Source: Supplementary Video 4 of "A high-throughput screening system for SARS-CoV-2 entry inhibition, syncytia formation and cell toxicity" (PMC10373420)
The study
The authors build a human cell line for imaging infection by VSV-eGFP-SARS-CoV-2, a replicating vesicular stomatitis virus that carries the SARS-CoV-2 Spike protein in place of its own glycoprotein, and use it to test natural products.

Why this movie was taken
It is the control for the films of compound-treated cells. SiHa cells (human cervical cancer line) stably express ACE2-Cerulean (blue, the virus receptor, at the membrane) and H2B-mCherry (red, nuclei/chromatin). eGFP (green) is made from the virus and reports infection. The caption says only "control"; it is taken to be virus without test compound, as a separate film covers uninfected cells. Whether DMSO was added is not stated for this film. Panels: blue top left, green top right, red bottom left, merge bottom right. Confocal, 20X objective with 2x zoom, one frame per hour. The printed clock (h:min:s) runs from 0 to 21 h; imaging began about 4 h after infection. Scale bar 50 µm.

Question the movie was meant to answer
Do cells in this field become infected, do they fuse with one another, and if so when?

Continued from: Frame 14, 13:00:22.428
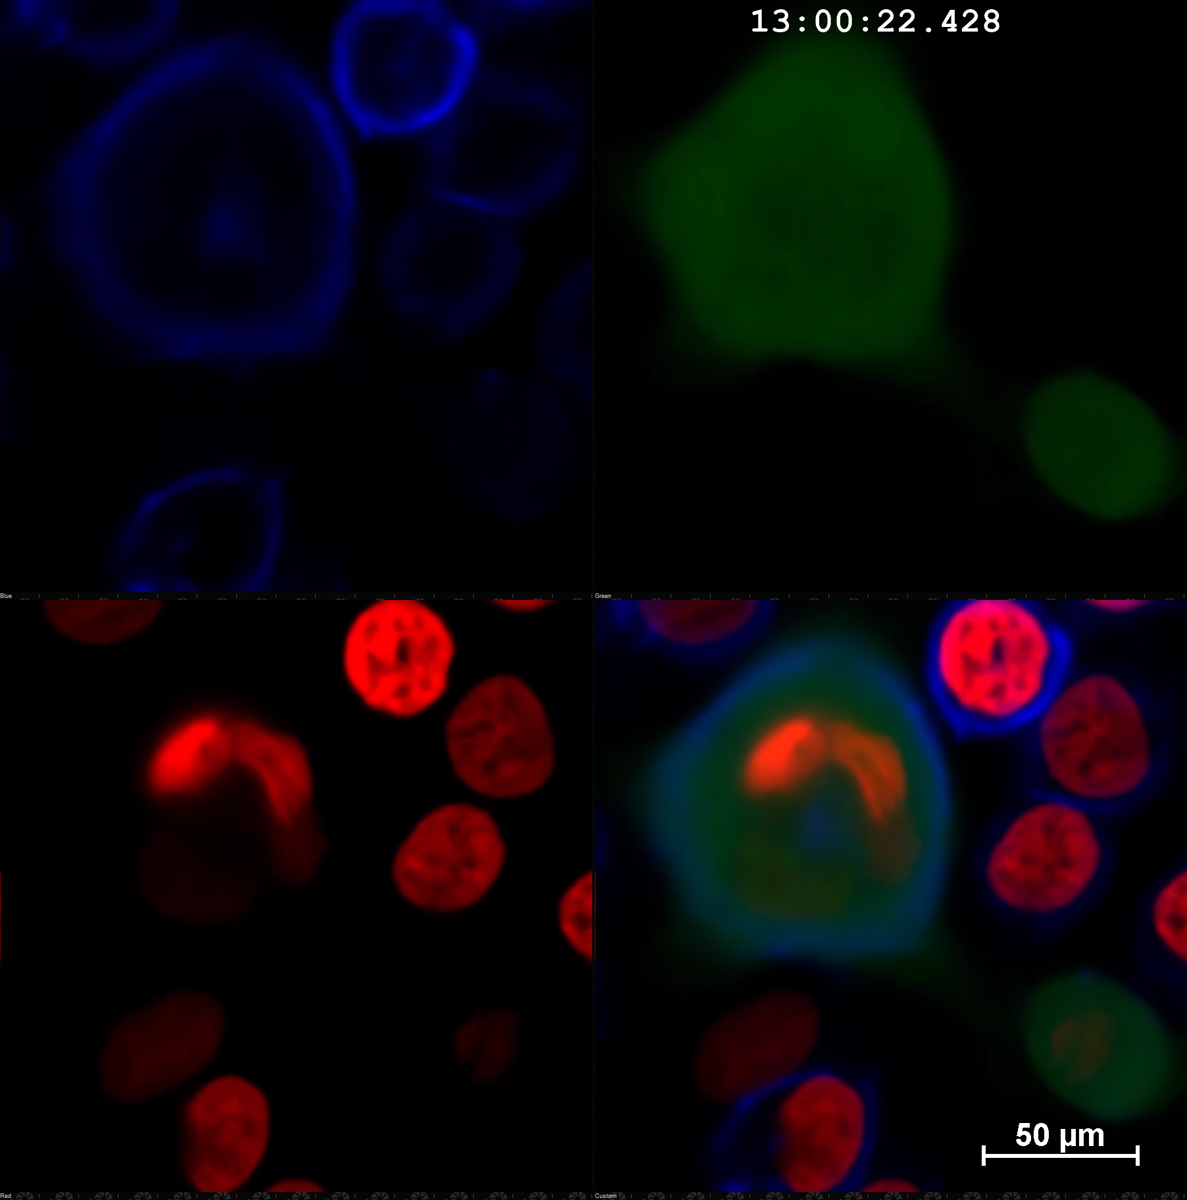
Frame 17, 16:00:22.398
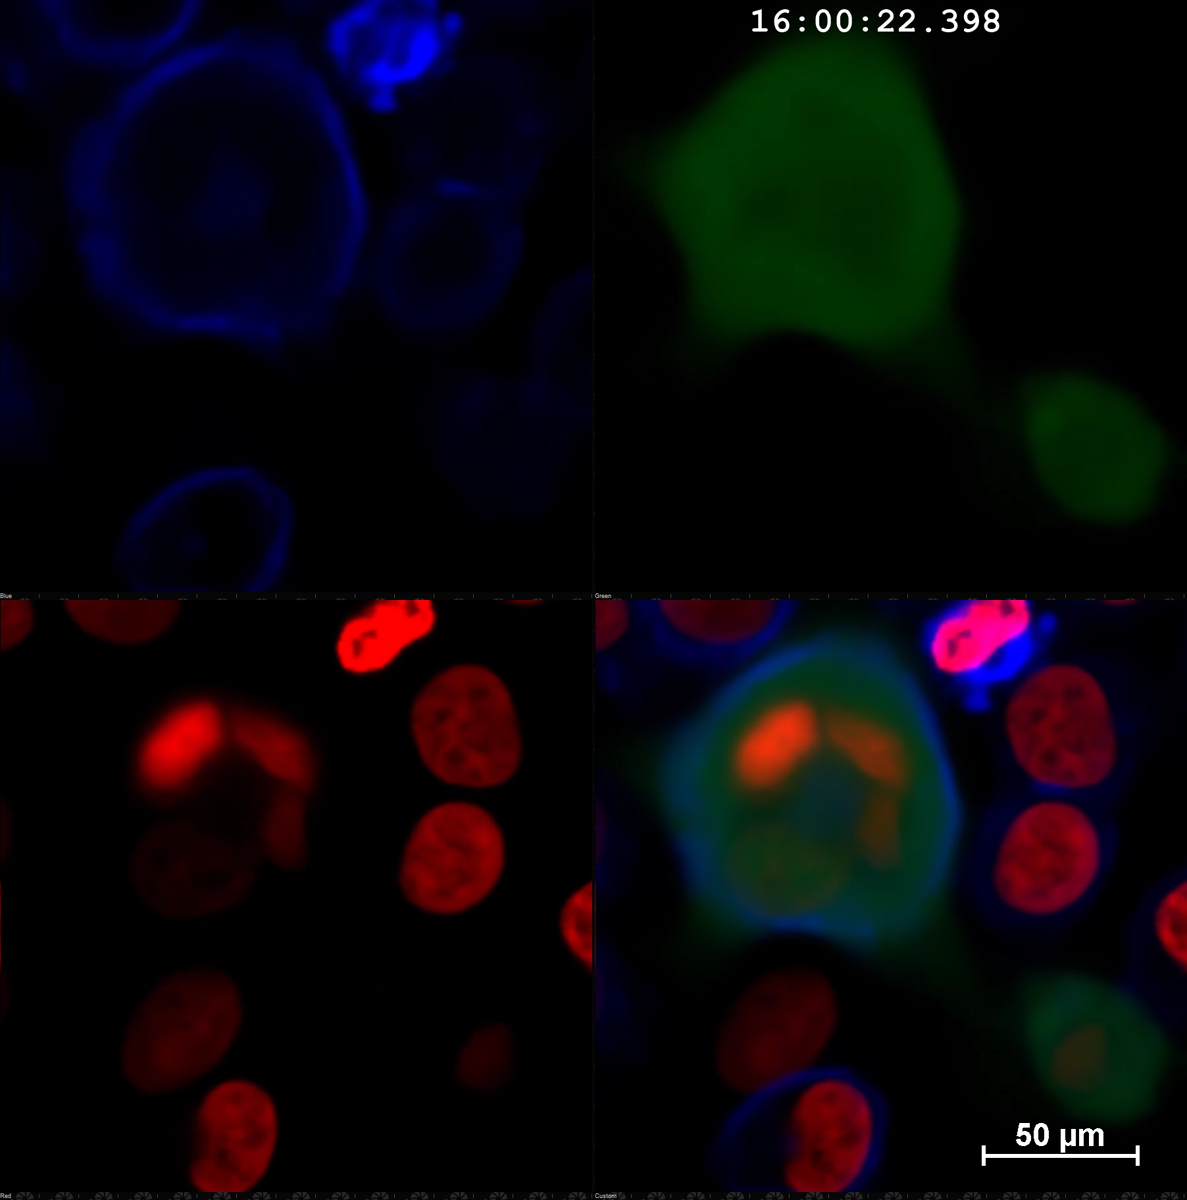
The syncytium has stopped growing and holds a stable architecture while an eGFP-negative neighbour abruptly collapses. From 13 to 16 h on the clock, the fused body recruits no one. Its nuclei keep their arc around the internal ACE2 patch, supporting a maintained central hub, and eGFP stays level, so the cell still retains its contents. H2B brightness there varies back and forth, probably with focus.

The ACE2-rich neighbour keeps a smooth, round rim through 15 h. By 16 h its ACE2 has crumpled into bright, bleb-like clumps and its nucleus has shrunk into a dense, lobed mass, suggesting apoptosis. A division with a blebbing cortex is possible, but no clear plate or paired chromosome sets appear. Without detectable eGFP, this can't be attributed to viral replication; stress or undetected infection could contribute.

The infected daughter still has its own nucleus, and the faint eGFP strand toward it remains unresolved. Two nearby ACE2-positive cells stay negative, probably because they lack a fusion-competent contact.

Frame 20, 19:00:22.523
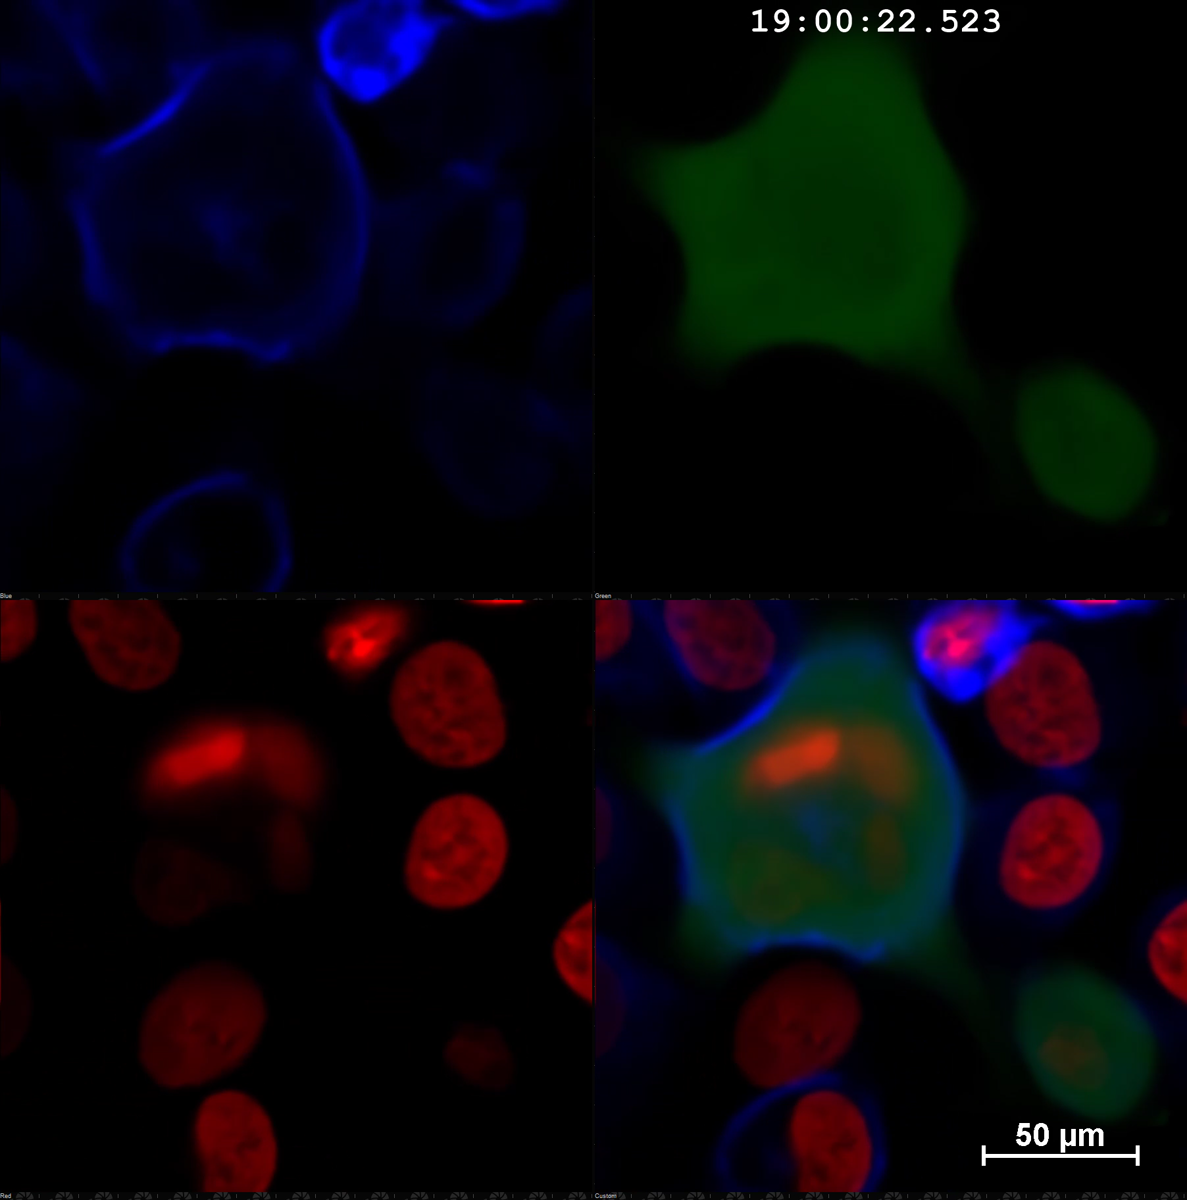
The syncytium recruits no one in these three hours, but it is now probably pulling on its attachments. From 18 h on the clock its rounded margin becomes star-shaped, with inward-curving ACE2-lined edges between pointed corners, most clearly beside a neighbour that has moved against it. Such arcs usually form when cortical actomyosin contracts between anchored sites. Neighbours pushing inward could contribute. eGFP remains even and roughly level, so there is no sign of leakage or lysis about 23 h after infection. The nuclear arc and central ACE2 patch persist, while the blurred H2B is probably a focus effect.

The collapsed ACE2-rich neighbour does not recover, which favours death over division. Its ACE2 blebs smooth into a compact, very bright body at 17-18 h, then turn knobbly again by 19 h. Its nucleus keeps shrinking and dimming, whereas the daughters of the division early in the film enlarged within an hour. Sinking out of focus could add to the dimming. A new ACE2-bright rim enters at the field edge by 19 h; a sister there can't be excluded.

The neighbour stays eGFP-negative, and the infected daughter keeps its own outline.

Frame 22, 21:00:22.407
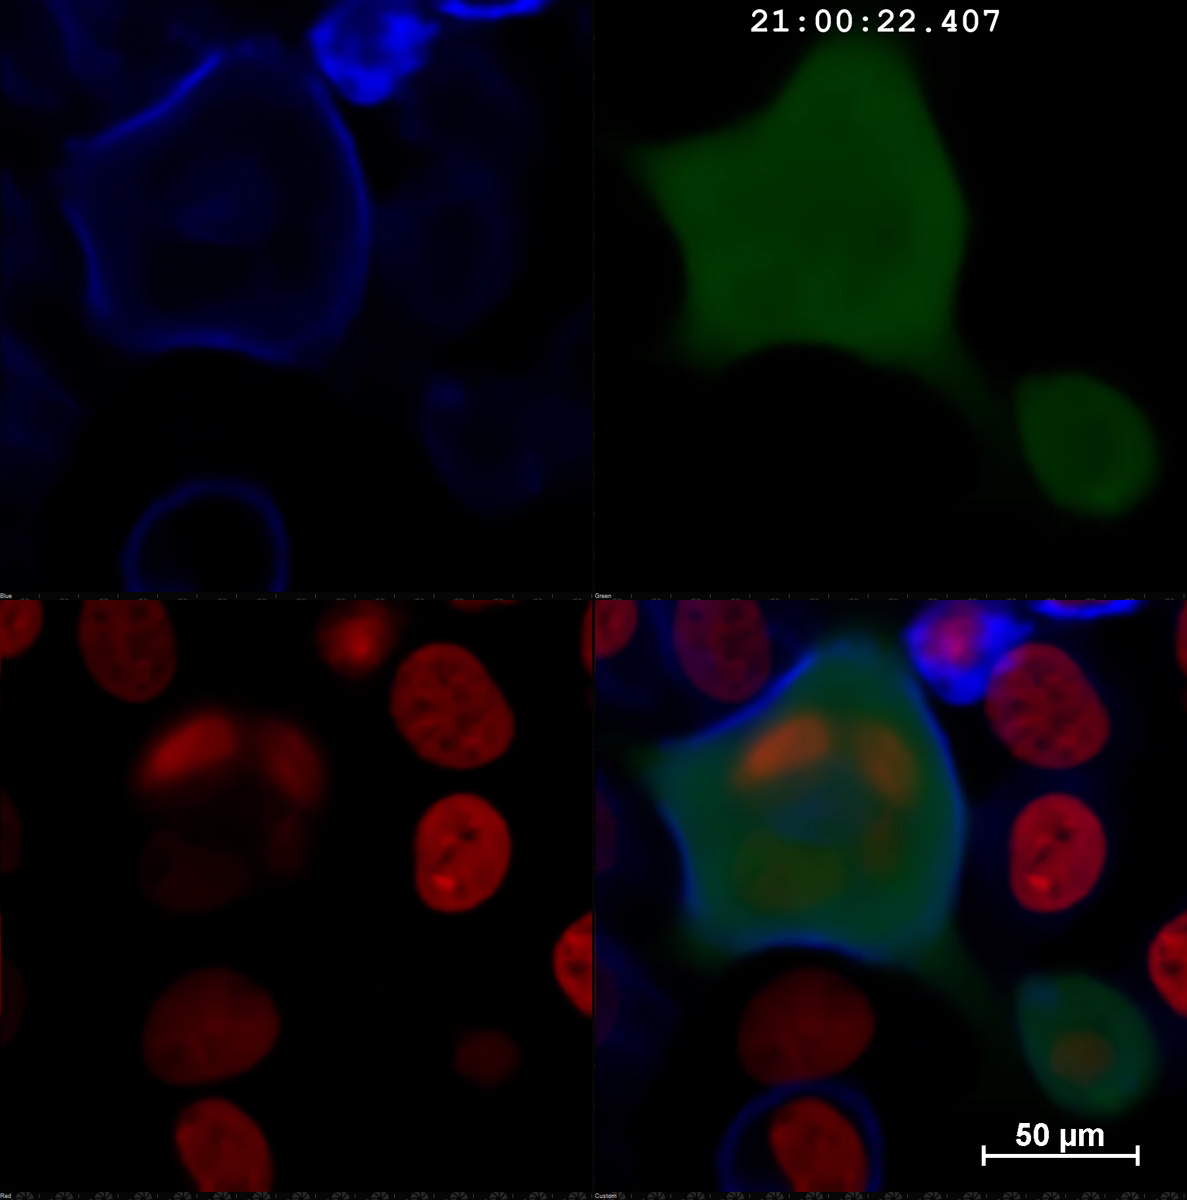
The syncytium neither recruits a cell nor breaks down, so about 25 h after infection it remains one intact, eGFP-filled body. Its star shape persists and one corner reaches slightly farther out, consistent with tension between anchored sites. The smooth hollow in its opposite margin faces a neighbour with little detectable ACE2, which could be pushing inward, and whose low receptor might explain why it never fused. The nuclei keep their arc; the central ACE2 patch looks more diffuse, through membrane dispersal or focus.

The infected daughter becomes teardrop-shaped, with ACE2 gathered at the corner facing the syncytium and the eGFP neck between them plainer. This could be a pulling or adhesive contact, or a narrow cytoplasmic connection; its separate outline gives no clear evidence of full fusion. The compact ACE2-rich neighbour still hasn't fragmented, but its nucleus shrinks and fades further under a knobbly surface, so death remains likelier than division.

Overall, this field became clearly infected by 4 h on the clock, began fusing between 7 and 8 h, and stopped visibly recruiting after 11 h. Spike-ACE2 binding remains the likely driver, not directly tested here.

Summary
In these SiHa cells, virus-encoded Spike probably binds ACE2 on neighbouring cells, so infection can spread by merging cells. At 0 h on the clock (about 4 h after infection), cells were separate, eGFP-negative and still dividing. Two adjoining, probable sister cells showed a first trace of eGFP at 3 h and clear viral expression at 4-5 h, while still separate.

Between 7 and 8 h, one sister merged with at least two neighbours, one of which had been eGFP-negative. The syncytium took in the cell with the brightest H2B by 9 h, the other sister by 10 h and a dim-H2B cell by 11 h, giving at least six nuclei. The last nucleus then moved inward, and the visible nuclei formed an arc around internal ACE2.

No further recruitment was evident. An ACE2-rich, eGFP-negative neighbour collapsed at 16 h and probably died. From 18 h the syncytium became star-shaped, probably under tension between anchored sites, yet stayed intact and eGFP-filled to 21 h. One infected daughter kept its own outline, though a dim eGFP neck left a narrow connection unresolved, and many neighbours stayed negative.

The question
Yes: cells in this field become infected and fuse. Infection is clear at 4-5 h on the clock (about 8-9 h after infection). Fusion begins between 7 and 8 h (about 11-12 h) and continues until 10-11 h. The 5 h frame shows two eGFP-positive cells with separate ACE2 rims; the 10 h frame shows one rim and continuous eGFP around at least five nuclei. The film of uninfected cells shows divisions but no fusion.

The answer is clear for occurrence, but partial for timing and mechanism. Hourly frames bracket each event, eGFP lags behind viral entry, and Spike is not labelled. One focal plane may hide nuclei or contacts, and one field cannot give rates.

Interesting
1. The fused nuclei gather in an arc around internal ACE2, visible at 16 h. A syncytium in another infection film of this study (Supplementary Video 2) also bends its nuclei in an arc, around a bright Cerulean patch. This suggests a shared centrosome-Golgi hub. I am confident of the arc, less so of the hub. Staining pericentrin and Golgi, and inhibiting dynein or microtubules after fusion, would test it.

2. Recruitment stops after 11 h, and an ACE2-rich neighbour never joins before it collapses at 16 h, while weakly ACE2-positive cells do. Contact geometry, protease supply, surface Spike or antiviral responses may limit fusion more than receptor level. The pattern is clear here, but the cause is a guess and contact is uncertain in one plane. Surface-Spike labelling, 3D imaging and adding fresh ACE2-positive cells late would help.

3. Two adjoining cells show closely matched eGFP onset, and a nearby cell, eGFP-negative at 6 h, gives two eGFP-positive daughters at 7 h. Infection may pass through mitosis to both daughters. I am moderately confident for the observed division; the first pair's kinship is inferred. Tracking lineages from before infection, with viral RNA imaging and entry blocked after uptake, would separate inheritance from independent infection.

